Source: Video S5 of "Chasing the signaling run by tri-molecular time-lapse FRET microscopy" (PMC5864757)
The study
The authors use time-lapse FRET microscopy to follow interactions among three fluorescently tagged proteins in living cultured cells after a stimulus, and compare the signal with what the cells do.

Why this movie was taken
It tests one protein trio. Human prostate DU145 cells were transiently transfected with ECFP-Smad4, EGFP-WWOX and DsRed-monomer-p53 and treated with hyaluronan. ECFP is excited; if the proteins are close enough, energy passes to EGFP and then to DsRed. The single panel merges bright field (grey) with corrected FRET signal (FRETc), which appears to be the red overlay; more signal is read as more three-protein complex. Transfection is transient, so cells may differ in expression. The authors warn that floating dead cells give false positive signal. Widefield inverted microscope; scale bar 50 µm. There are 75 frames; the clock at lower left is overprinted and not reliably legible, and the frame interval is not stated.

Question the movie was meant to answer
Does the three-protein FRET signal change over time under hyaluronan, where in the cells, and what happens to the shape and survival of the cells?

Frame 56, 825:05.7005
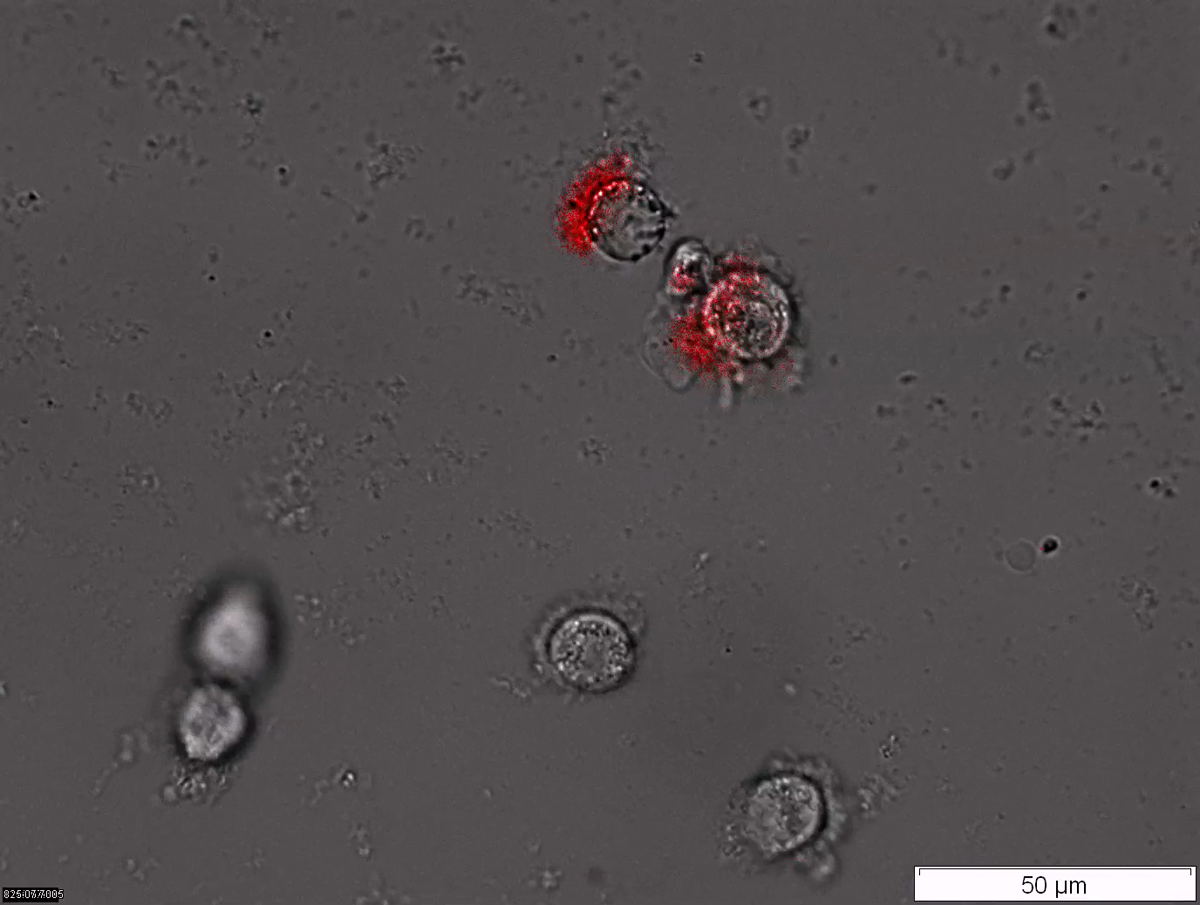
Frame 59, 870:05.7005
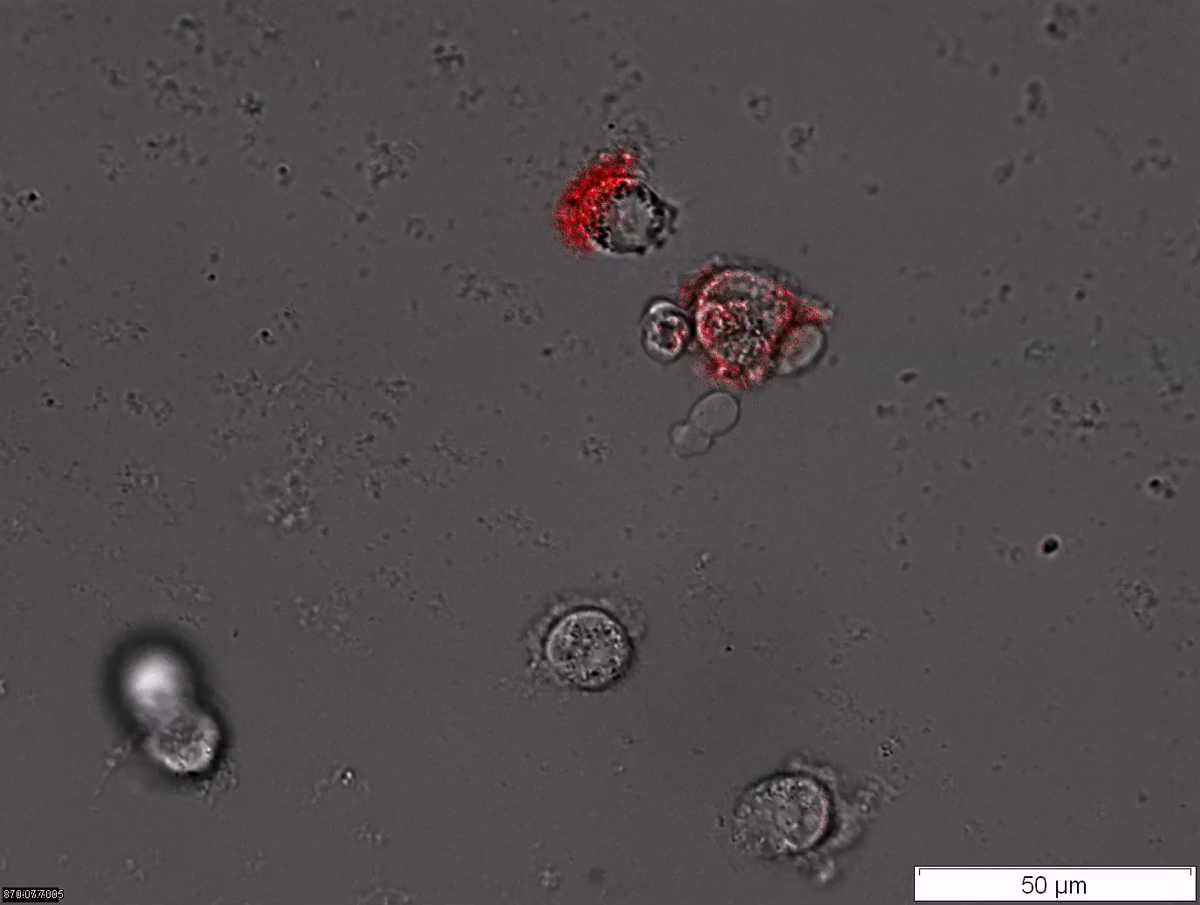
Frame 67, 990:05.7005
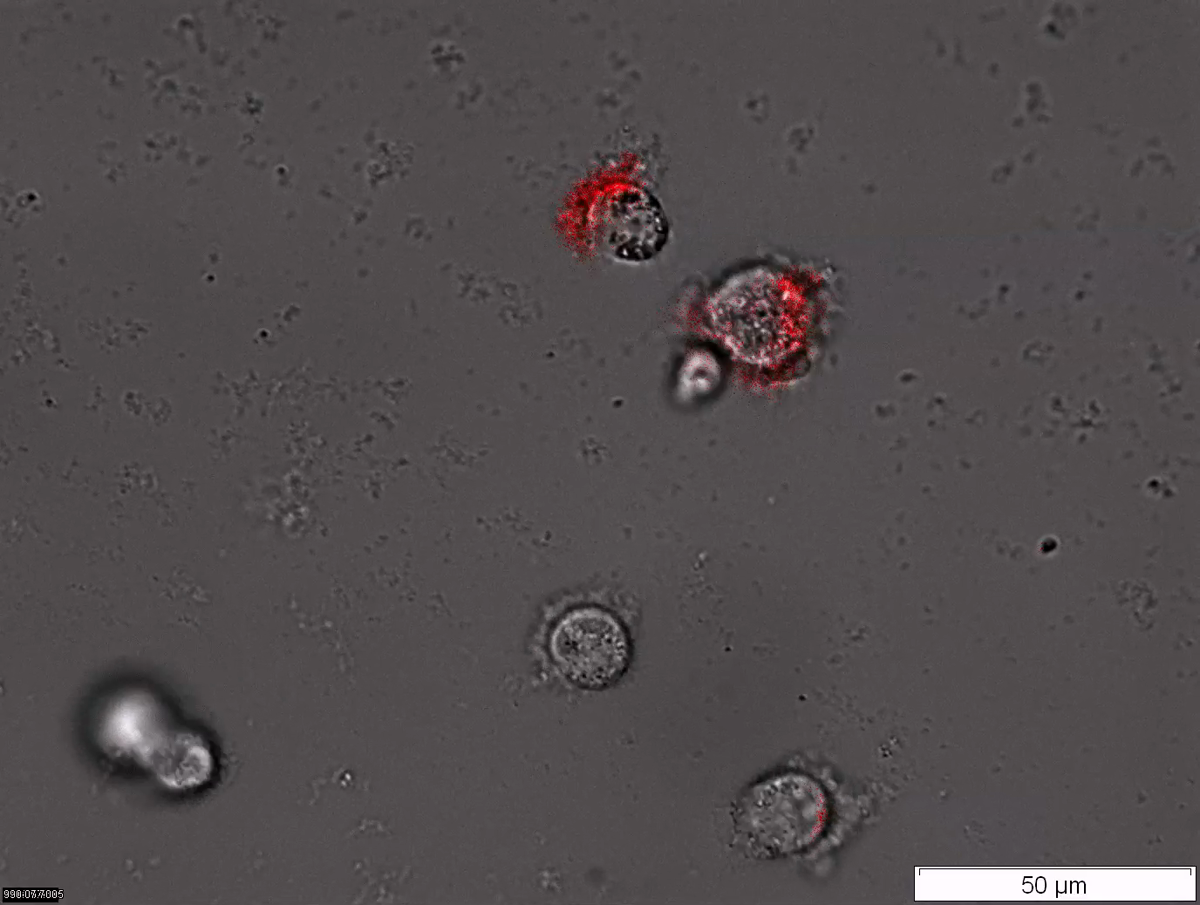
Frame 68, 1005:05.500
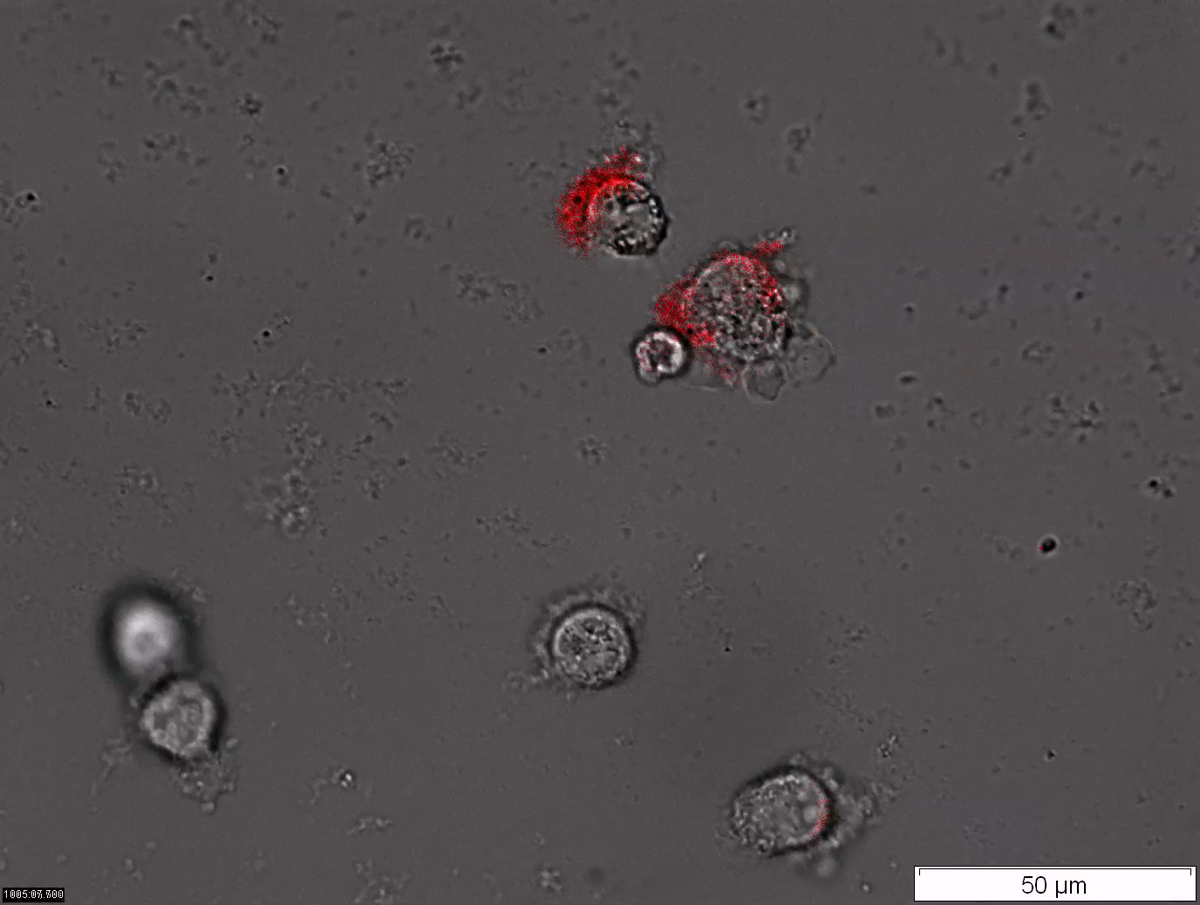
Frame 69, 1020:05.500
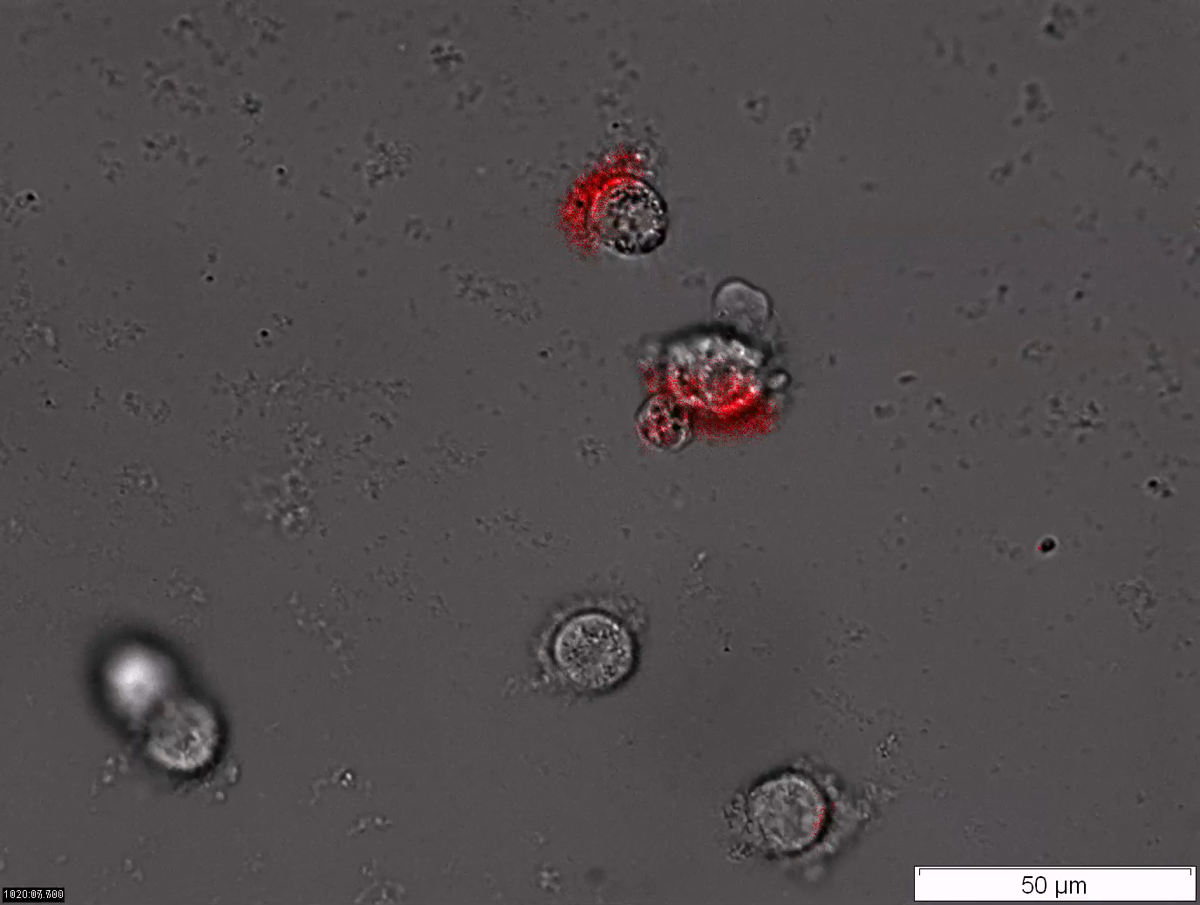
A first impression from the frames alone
A long-lived, FRETc-containing lobe that orbits the larger cell instead of retracting like its blebs. Seen: a dense lobe is present by about frame 56. It becomes a smooth, refractile sphere (frames 58-64), shifts to different sides of the cell, carries speckled FRETc around dark spots at frame 69, and barely meets the parent body at frame 75. Over the same period the pale blebs appear and vanish within one or a few intervals and lack evident FRETc. Established: ordinary blebs usually retract quickly once the actin cortex re-forms; cytoplasts, large apoptotic-type bodies and expelled engulfed cells can persist as bounded spheres. Inference: this may be a resealed cytoplast-like body that has taken organelles and labelled proteins, joined by a thin flexible neck, while the parent goes on blebbing without clear fragmentation. A small cell released from inside or beneath the larger one is a less likely alternative.

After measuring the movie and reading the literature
Blebbing cell carries a lasting granule-filled ball
In one movie, one of two labelled prostate cancer cells acquires a single granule-filled ball, about 6–10 µm wide, that stays beside it for at least 3.5 hours; where the ball came from and whether it is sealed off were not tested.

The tests that would settle what this body is (membrane continuity, DNA, mitochondrial and death markers, finer sampling) cannot be run on these data. What follows is one body at one of two labelled cells in one movie.

The larger labelled cell blebs throughout the second half of the movie. Most blebs are clear and thin-walled and look different in successive frames, though I did not track their lifetimes. One structure differs. At frame 53 small refractile blebs stand at the upper left margin; at 54 a rounded body has granules and red overlay to one side of a clearer sphere; at 55 a granule mass lies beside a transparent envelope. A dense body with a dark halo is present at 56-59 and 61-75. At 15 min per frame that is 3.5 h unbroken, and 5.25 h only if identity holds across frame 60, where it cannot be identified.

Red covers more than 5% of the lobe disc in 17 of 20 frames, against zero in cell-free background, zero in 18 of 20 discs just beyond it and zero in 9 of 11 chosen pale-bleb discs; its texture is coarser than in 10 of 11 bleb discs by several-fold in most. Against this, two bleb discs are red, and other blebs touching the cell show speckle, so the contrast is of degree. All red in the field collapses in some frames, so its time course means nothing, and refractile bodies can give false positives, as the authors warn.

The reported orbit is wrong. The body keeps to a sector of about 95 degrees and moves with the parent (step correlations 0.80 and 0.68). It lies somewhat farther off at 73-75 (up to 21.2 µm by hand, 17.9 µm automatically), which hints at separation. It is irregular until about 63 and evenly round only near the end.

The simplest account is a bleb that received granular cytoplasm and did not retract, attached or sealed (60%, inference from 2-3 frames). A dying-cell fragment, a small or expelled cell, and a drifting dead cell remain possible. Nothing here tests whether hyaluronan or the protein complex causes it.

The source's Fig. 2 plots FRETc and shows a still matching frame 51, before the lobe; text read there and in the earlier report describes blebbing without death, not this body. The nearest opened work is on blebbisomes, about 10 µm but formed by retraction and not from a bleb; DU145-lineage large vesicles of 1-10 µm are also known. What is left as new is one possible bleb-derived example, unrepeated in the one comparable movie sampled (S4). Interest is modest.

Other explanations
1. Dying-cell fragment, about 15%. FOR: large granular bodies form on dying cells; the parent looks coarsely granular by 70-75. AGAINST: one dense body only, no break-up, parent still blebbing at 75; the paper states no cell death. No death reporter, so untested.
2. Small cell, or released engulfed cell, about 12%. FOR: its rim of about 10 µm is not far below small cells of this field; the parent shows concentric internal contours at 31-46; it separates slightly late. AGAINST: those contours also fit a nucleus; the body is irregular early and appears beside a clear bleb envelope.
3. Floating dead cell or debris that drifted in, with false-positive red, about 13%. FOR: the authors' warning for this movie; 15-min gaps would hide arrival; the lower-left pair includes an out-of-focus floating body that visibly shifts round its partner (by eye, not measured), so shifts need no active process. AGAINST: first seen in or near focus at the bleb site; co-motion with the parent; the lower-left floating body shows no evident red by eye.
4. Two successive lobes taken for one across frame 60: not excluded, and compatible with any of the above. Less likely for 61-75, where one dense body is visible in every frame.

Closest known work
Nearest opened: PMC11906356 (passages), blebbisomes: organelle-rich fragments without a definable nucleus, average 10 µm, up to 20 µm. Same: size and cell-like granular content. Differs: formed when a substrate-attached part is left on retraction, joined by a nanotube, explicitly not from a membrane bleb; here the body appears at a bleb site and was not clearly seen to bleb. Left as new: only the possible bleb-derived route, from 1 event.
PMC6639931 (opened, passages): non-apoptotic blebs and large vesicles, 1-10 µm, from DU145R80 and fewer from DU145. Same: cell line family and size. Differs: no hyaluronan/Smad4/WWOX/p53; no hours-long imaging of one granular lobe in passages read.
PMC12540046 (opened): commentary describing detached balloon-like blebs, at odds with the primary paper on origin.
PMC5386674 (opened, passages): first report of this experiment, blebbing only.
PMC6461924 (opened, passages): HT-1080 blebbing and vesicle shedding imaged live.
Not opened: PMC4484459 (large oncosomes shed from blebs of prostate cancer cells, 1-10 µm); PMC5624876 (entosis stages).

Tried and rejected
True orbiting: rejected, bearing covers only about 95 degrees and much of the travel is parent motion. A lobe FRETc time course: rejected, red falls frame-wide, visibly in both cells, at 60, 66, 72 and 74. Growth of the lobe: not claimed, fitted edge depends on focus. Neck by line profile: inconclusive because of the halo. All pale blebs free of red: rejected, 2 of 11 discs were red and some unmeasured blebs carry speckle. A comparable body in S4: rounded red cells and large clear bubbles, none demonstrably bleb-derived at the sampling viewed. Entosis from internal contours at 31-46: not distinguishable from a nucleus. Repeated frames: none found, frame-to-frame change 2.6-4.4 grey levels and background steady.

